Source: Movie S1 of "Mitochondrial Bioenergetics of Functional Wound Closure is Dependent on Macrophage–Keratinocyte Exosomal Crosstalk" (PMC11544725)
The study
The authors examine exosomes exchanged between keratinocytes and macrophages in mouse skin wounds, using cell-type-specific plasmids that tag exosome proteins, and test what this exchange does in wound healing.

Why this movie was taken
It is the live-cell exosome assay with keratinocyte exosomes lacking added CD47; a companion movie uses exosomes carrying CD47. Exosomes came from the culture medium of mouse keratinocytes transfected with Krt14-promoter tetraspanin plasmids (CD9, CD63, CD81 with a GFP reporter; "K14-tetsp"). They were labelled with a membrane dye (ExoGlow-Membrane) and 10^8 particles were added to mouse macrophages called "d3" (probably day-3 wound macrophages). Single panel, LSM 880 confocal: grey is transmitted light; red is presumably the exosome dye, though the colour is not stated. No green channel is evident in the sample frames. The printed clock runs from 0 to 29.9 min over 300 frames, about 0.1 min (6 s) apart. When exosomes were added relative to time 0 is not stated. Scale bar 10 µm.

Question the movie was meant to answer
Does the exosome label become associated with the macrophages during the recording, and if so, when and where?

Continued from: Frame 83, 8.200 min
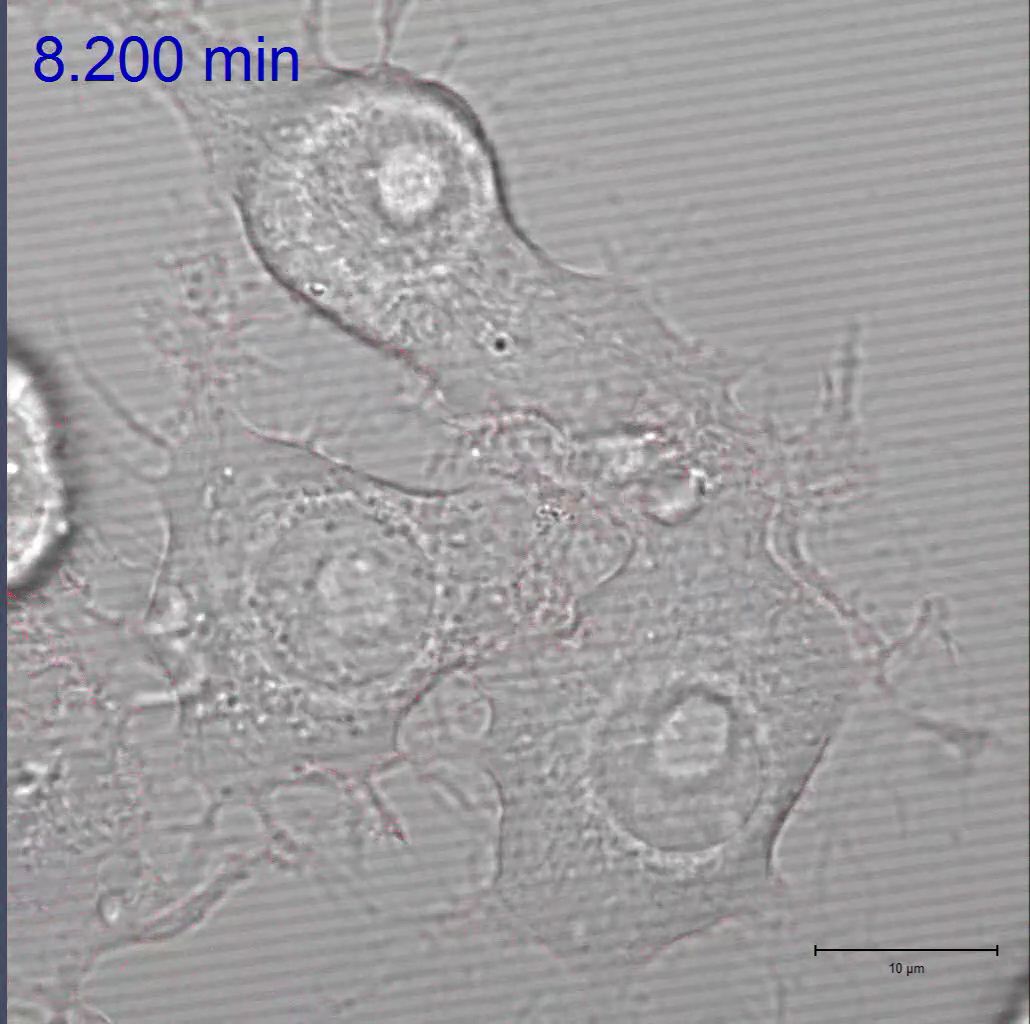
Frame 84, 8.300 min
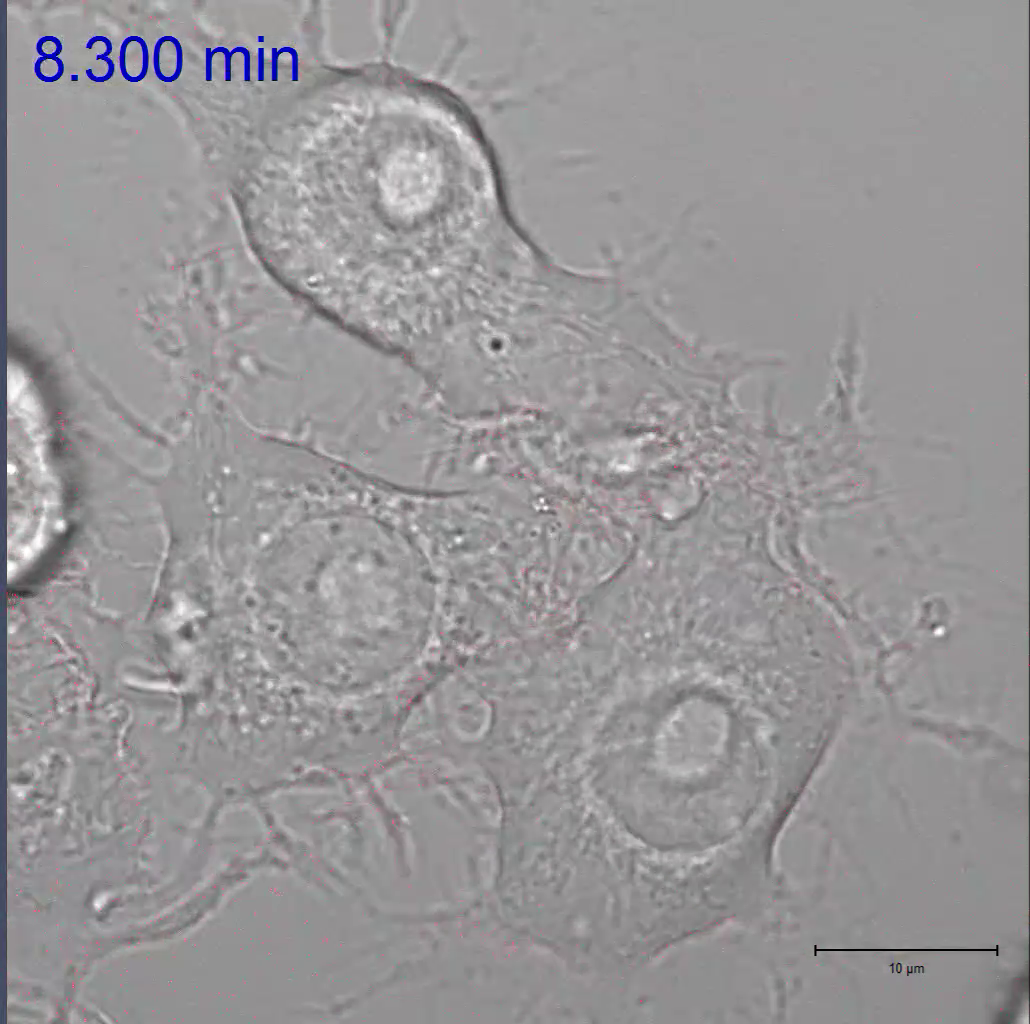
The macrophages keep ruffling, and the clearest change over these 6 s is on the vesicle-rich cell's margin near the rounded cell. A straight, rod-like membrane fold there lengthens from about 2 to 3 µm and sits about 1 µm closer to the rounded cell, while a neighbouring fold tightens into a compact, refractile tuft. Nearby nuclei hold still, so this is local membrane movement, probably actin-driven lifting and folding.

Much of the other apparent change is probably a focus shift: granules at the three-way contact flip from dark to bright, and fine filopodia or retraction fibres sharpen around all the cells at once. The new fibres and the thinner contact folds therefore cannot be counted as growth or collapse.

A refractile body about 1 µm across now sits at the tip of the lower cell's outer process, where none stood 6 s earlier. It could be the drifting clump arriving, but it shows no dye yet, and a change of focus could reveal a body already there. Dye specks elsewhere remain pixel-sized along margins, contacts and folds, without a patch gathering in the tuft, so uptake is still not shown.

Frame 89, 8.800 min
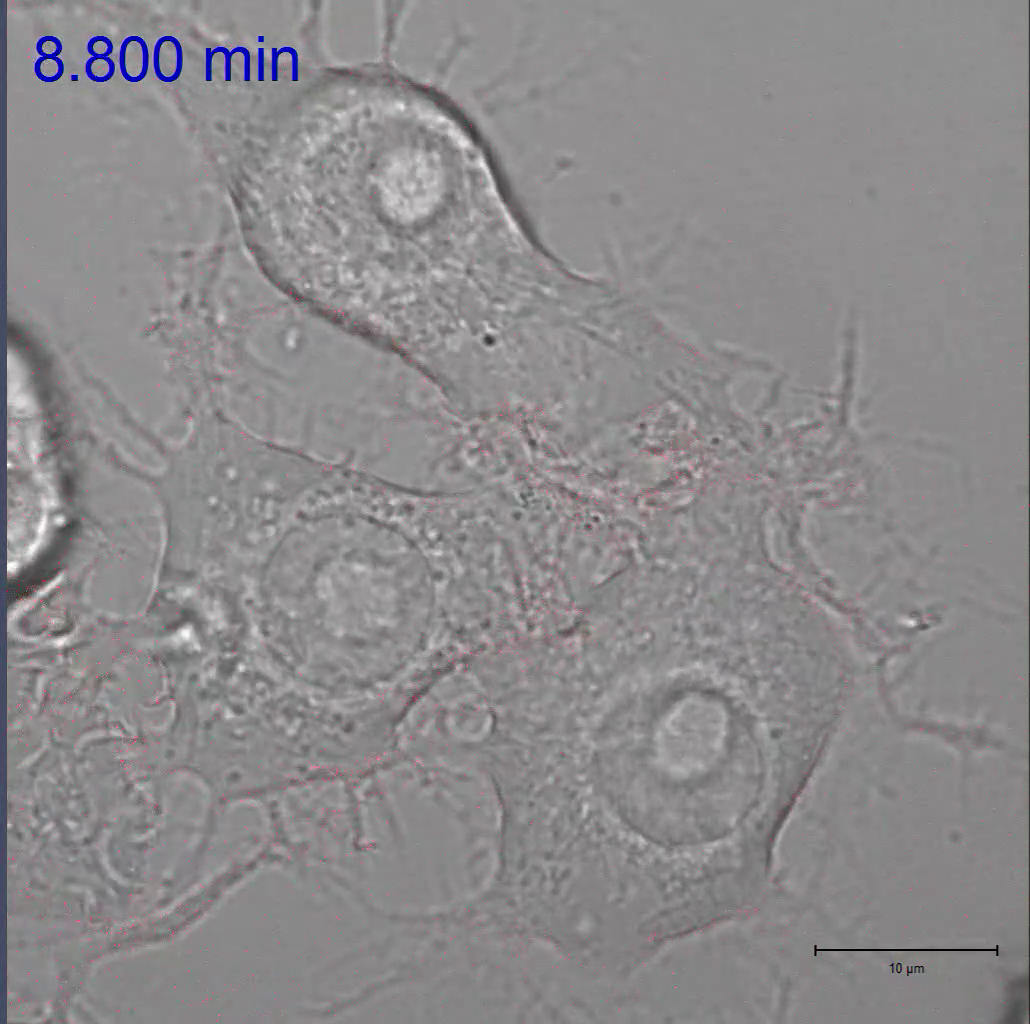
The macrophages rapidly turn over the ruffles on the vesicle-rich cell's margin. The rod-like fold bends at about 8.5 min, shortens toward a small rounded gap and is gone by 8.7 min, while the refractile tuft loosens by 8.6 min and re-forms as a curved fold slightly nearer the neighbouring cell. Losing a fold within 20 s or so fits actin disassembly and collapse; macropinocytic closure could also remove one, but no vesicle is seen pinching off or moving inward.

From about 8.5 min the neighbouring cell raises scalloped folds, which by 8.8 min extend up beneath the rounded cell. The thin process spanning the concave gap fades by 8.6 min, through detachment or a focus shift. At the three-way contact, the bright central fold flattens into a fine crumpled mesh.

The lower cell holds the refractile body at the tip of its outer process through 8.8 min, and from 8.4 min that body carries dye. Half a minute at one spot favours brief binding to the process over free drift. Elsewhere dye specks outline new folds almost as soon as they form but stay pixel-sized. Equally sharp folds carried no dye in the first minutes, so labelled membrane explains this better than image bleed-through; uptake remains unshown.

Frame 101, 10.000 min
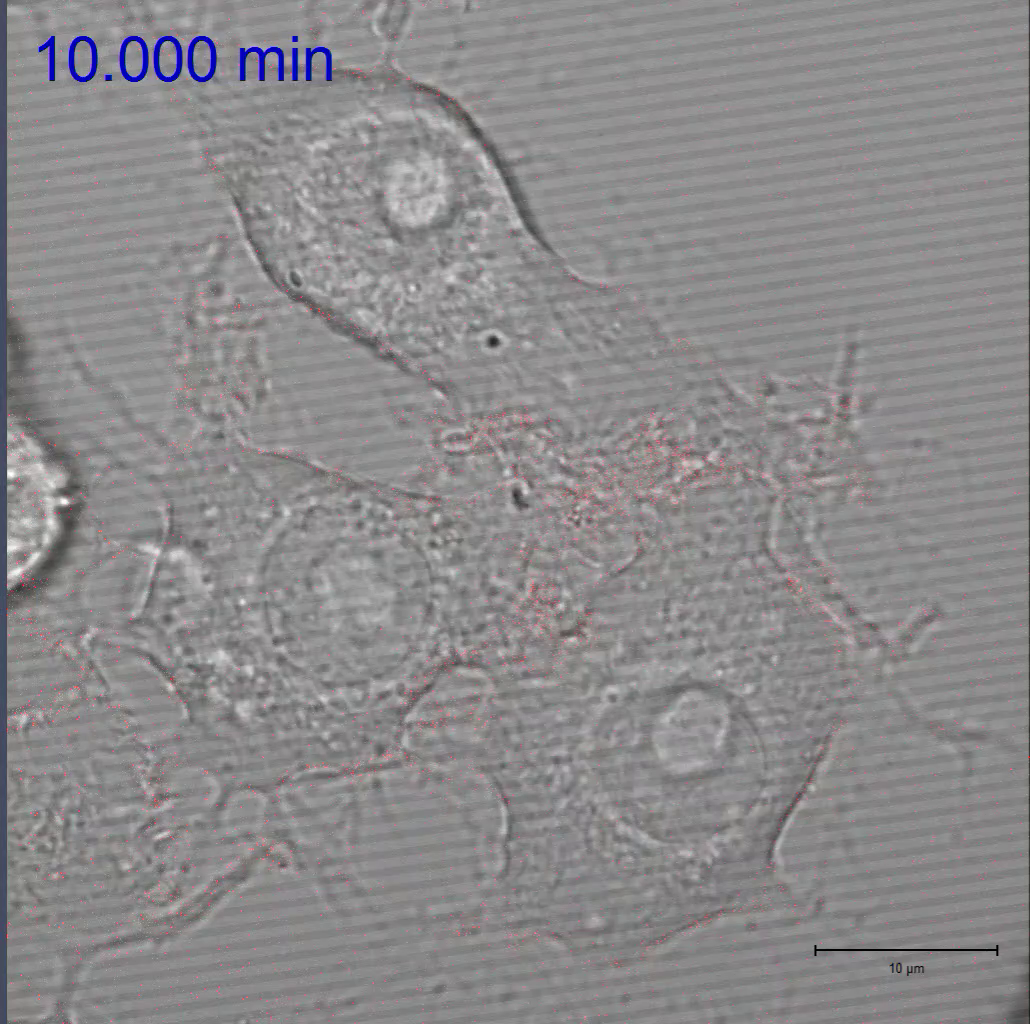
The vesicle-rich macrophage keeps rebuilding its margin facing the rounded cell. Its refractile tuft spreads by 9.2 min into a ring-like fold 4–5 µm across, a possible uptake cup. By 9.4 min the ring has become a straighter fold, which by 9.8 min crosses the concave edge toward the rounded cell, then weakens. This favours reopening or collapse over closure, and no sealed vesicle is seen moving inward. The thin process is back across the gap at 9.0 min, so its earlier fading need not mean detachment.

The rounded cell draws in its upper end by a few micrometres, probably by contraction or repositioning, though most of it is out of view. The neighbouring cell's scalloped folds subside into smoother arcs. The dye-bearing body on the lower cell's outer process is gone by about 9.2 min, through release or a shift out of focus, so its binding was brief or unconfirmed.

Dye is now plain along the three-way contact and in a loose patch where the vesicle-rich and lower cells meet, at about five times the level over substrate. It has grown steadily at both places since about 4 min, so this is lasting association, not a flicker. It follows folded membrane, and internalisation remains unshown.

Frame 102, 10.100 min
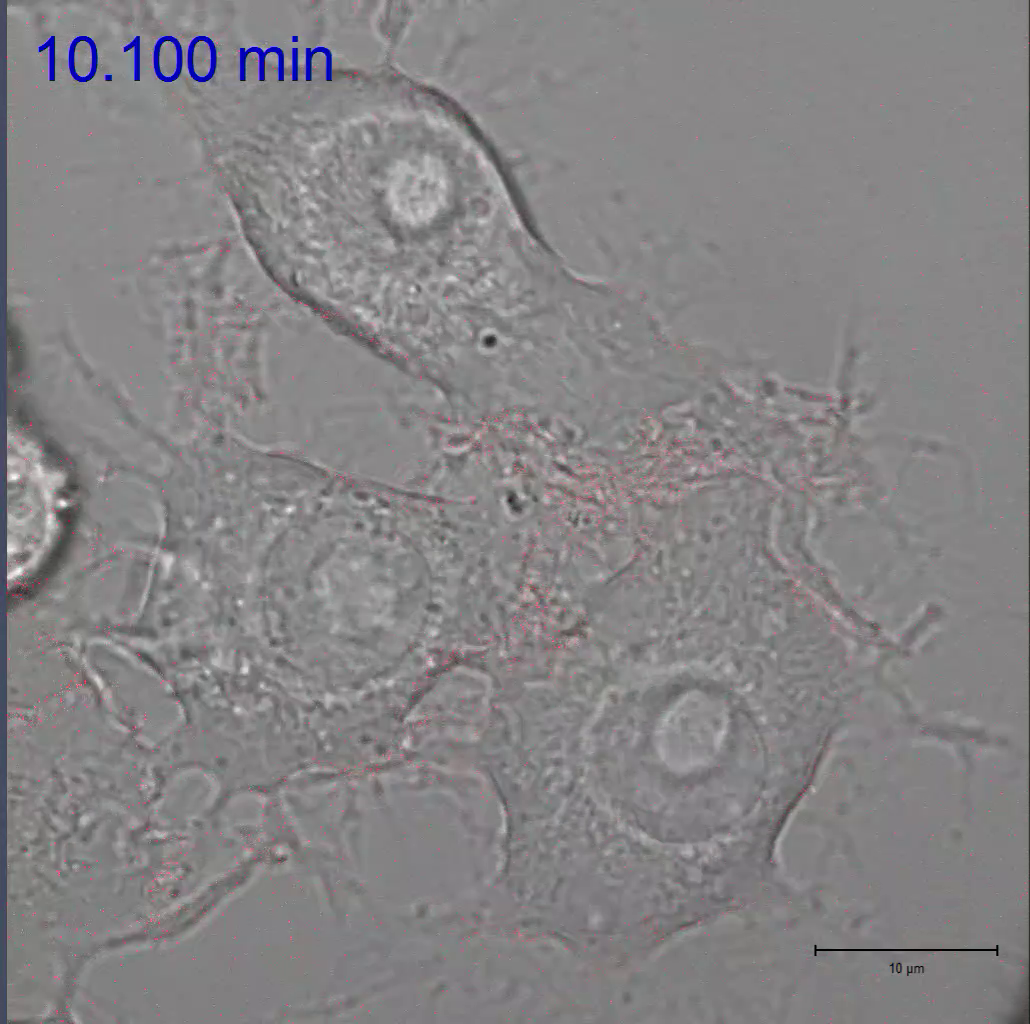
The macrophages keep the dye-rich zone at their contacts, extending an association that has been building for minutes. The loose patch where the vesicle-rich and lower cells meet stays in place for another 6 s, as does the denser signal along the three-way contact, and both remain now that the striping has gone. Striping therefore did not create them. The signal still follows crumpled membrane as separate specks, without rounding up into vesicles or moving toward a nucleus. Surface-bound exosomes and dye transferred into the membrane both remain possible, and uptake is not shown. Bleed-through from sharp folds is unlikely, because equally sharp folds carried no dye early on.

The vesicle-rich cell holds its straight fold along the concave edge, while the tuft beside it narrows to a small peak, probably as a ruffle subsides. Below it, arcs of facing membrane now outline a gap about 6 µm long more completely. Sharper focus and the loss of stripes probably explain much of this, so it is not evidence of a closing uptake cup. Nuclei and the upper cell's ring-like vesicle barely move.

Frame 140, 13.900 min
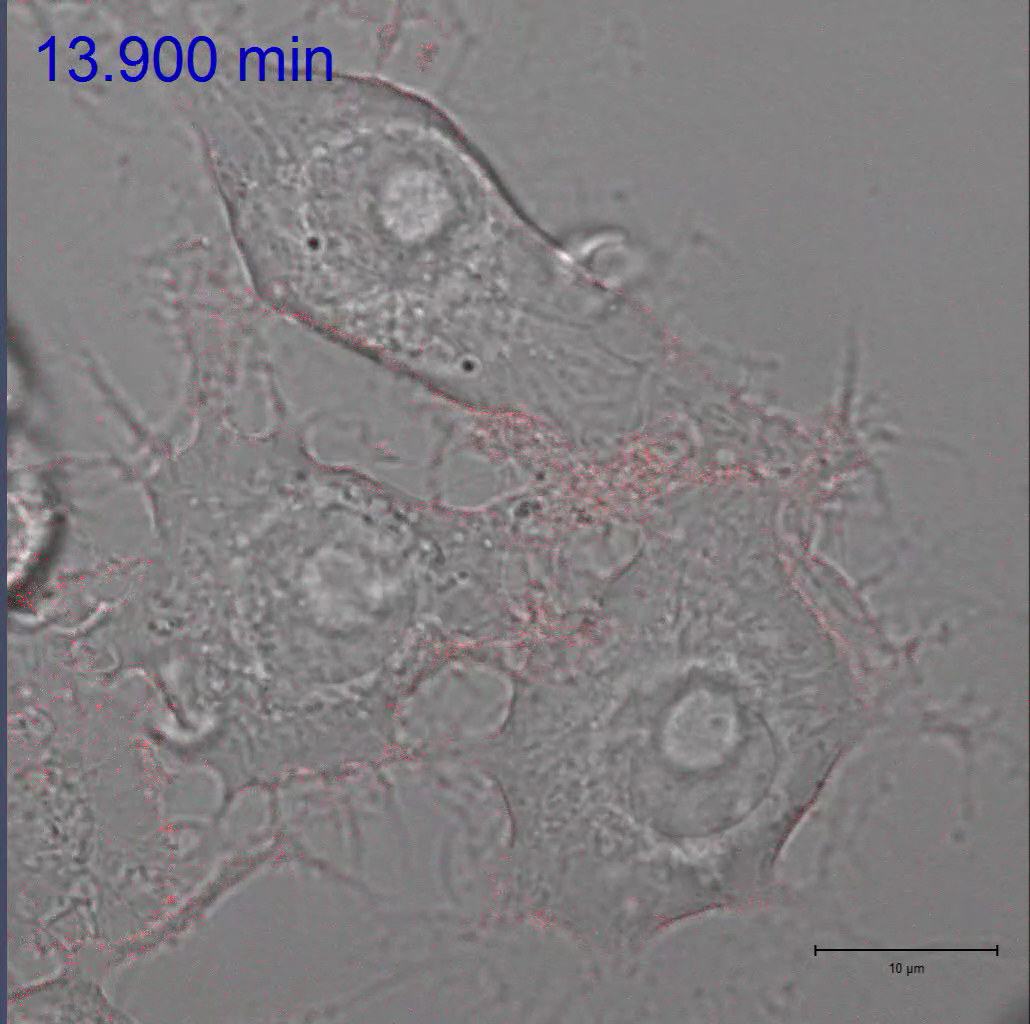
The macrophages keep gaining dye at their contacts. The three-way band stays put while the membrane under it is remodelled, and by 13.9 min it is nearly half as strong again as at 10 min. Dye also increasingly traces the upper cell's margins and the lower cell's outer edges. Exosomes bound to membrane, or dye transferred from them, would explain this. The patch between the vesicle-rich and lower cells narrows toward a line while its total signal holds, and no labelled vesicles are seen moving inward, so uptake is still unshown.

The upper cell ruffles separately on its opposite flank. A straight fold projects there from 11.6 min and subsides by 12.7 min; a second rises by 13.1 min and by 13.9 min has curled into a loop about 4 µm across, largely without dye. Ruffling alone therefore does not gather signal. Its ring-like vesicle moves about 1.7 µm toward the margin facing the vesicle-rich cell, and a dark vesicle on the far side of the nucleus becomes distinct from about 11.9 min, by transport or entry into focus.

The vesicle-rich cell's taut upper edge breaks into loops as thin membrane enters the gap, probably as local adhesions and tension change.

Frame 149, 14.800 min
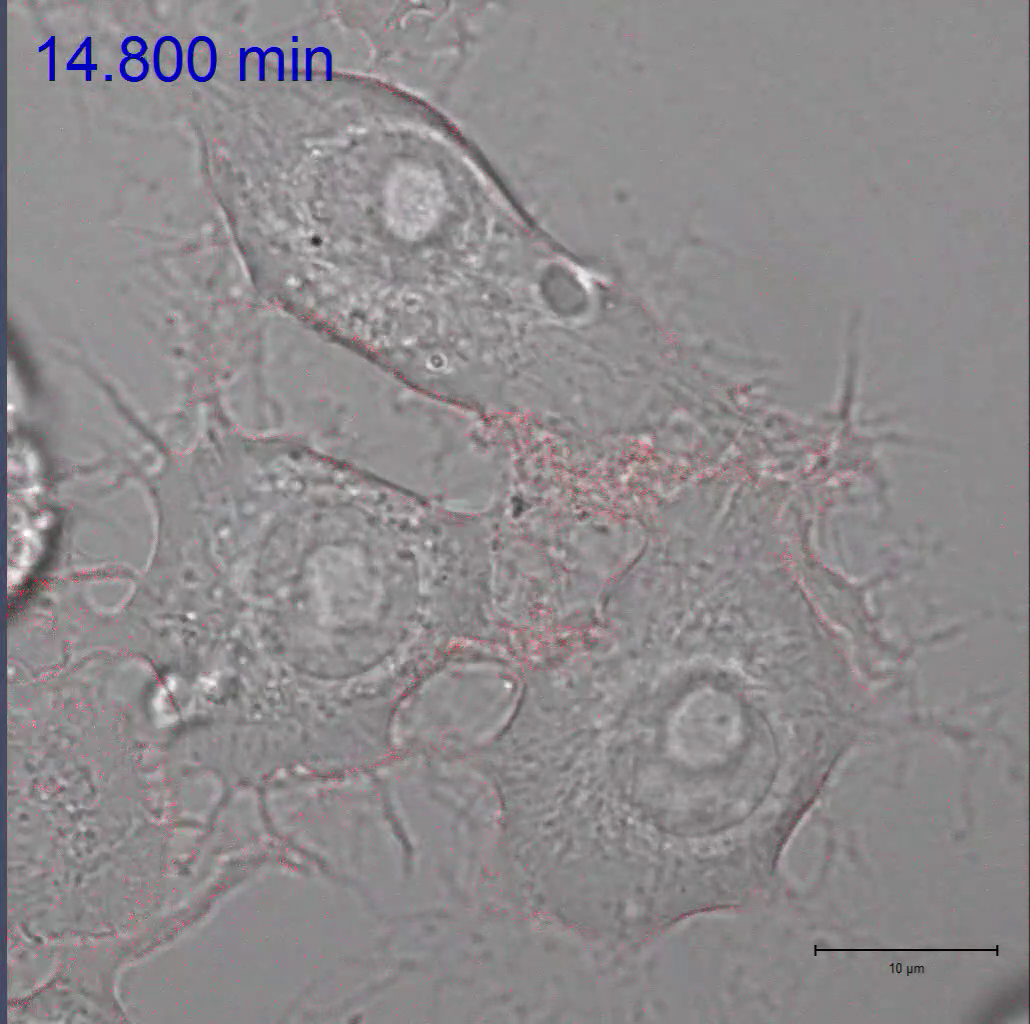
The upper macrophage appears to turn its flank ruffle into a large macropinosome, the clearest candidate for engulfment so far. The curled fold tightens against the edge by 14.2 min, encloses a rounded compartment by 14.4 min, and by 14.8 min a smooth-rimmed vacuole about 3 µm across lies inside the cell outline, with a bright fold still at its outer side. Actin-driven cup closure would explain this order, but a narrow opening to the outside cannot be excluded. The vacuole carries no evident dye, so it probably took in mostly fluid; fluid uptake alone does not show exosome uptake.

The vesicle-rich cell repeatedly refolds its margin facing the neighbouring cell: a loop about 3 µm wide forms by 14.6 min and collapses into a bright cluster by 14.8 min, through either closure or crumpling. It also restores its taut upper edge as the looped membrane clears.

Dye persists at the three-way contact, and the patch between the vesicle-rich and lower cells thickens again, so its earlier thinning was not lasting loss. Label still follows membrane, without visible inward transport.

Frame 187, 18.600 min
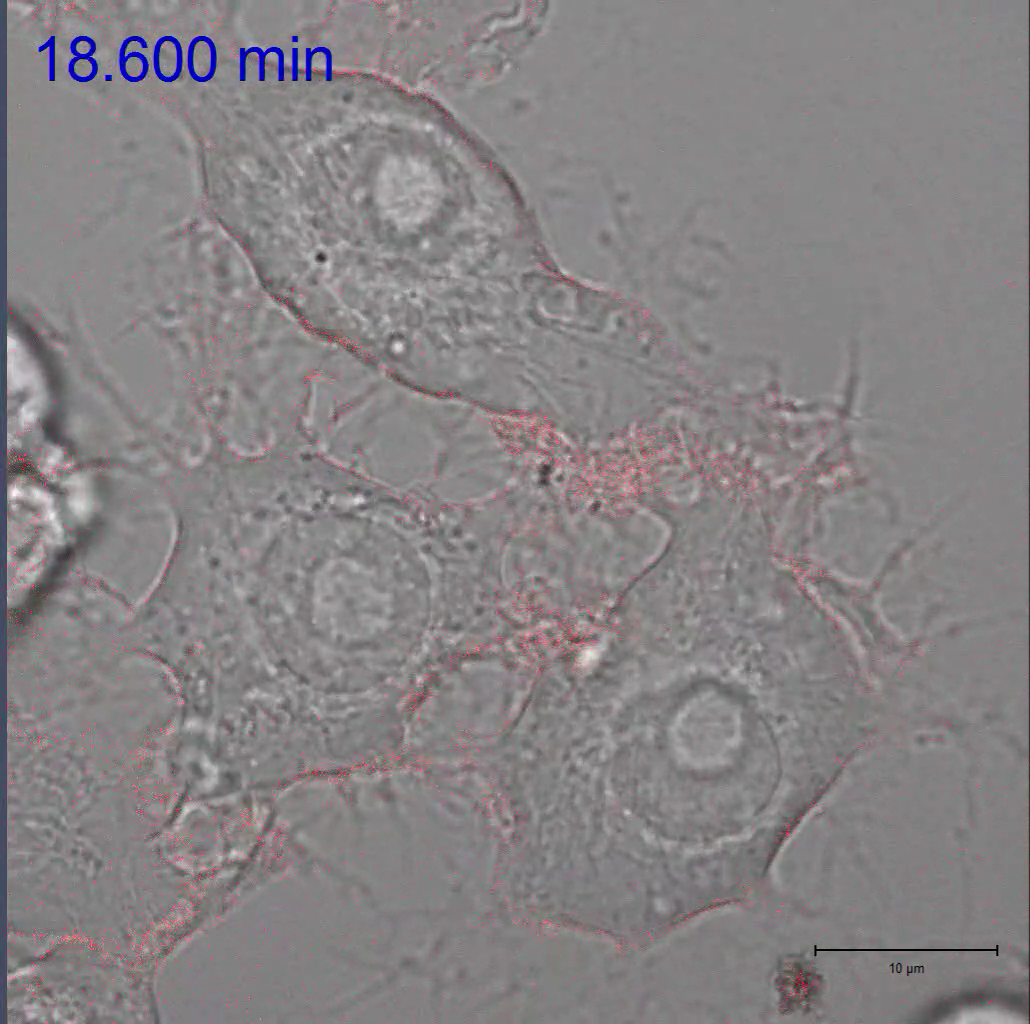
The upper macrophage keeps its candidate macropinosome. By 15.1 min the vacuole is a smooth ring about 2.5 µm across with a strip of cytoplasm between it and the margin, which strengthens the case for engulfment. It still presses against the edge at 16.7–17.1 min, changes shape as a second loop forms beside it at about 17.4 min, and by 17.8 min is a ring near 2 µm. At 18.6 min a folded compartment with a ring inside occupies the same place. It stays within about 1 µm of the margin, so inward transport is not seen, and a deep surface pocket cannot be excluded.

The three-way contact keeps its dye and looks denser, as does the patch between the vesicle-rich and lower cells, where a refractile body sits from 17.3 min. This favours cumulative exosome binding or dye transfer into membrane; no labelled vesicles are seen moving inward.

The vesicle-rich cell raises a brief ruffle into the gap below the upper cell at 15.4 min, then extends thin membrane there from 17.3 min. At its border with the neighbouring cell, folds curl into rings several micrometres across from 17.8 to 18.7 min, partly dye-lined. A dye-bearing clump about 2.5 µm across drifts in beyond the lower cell, uncaptured, and is too large for one exosome.

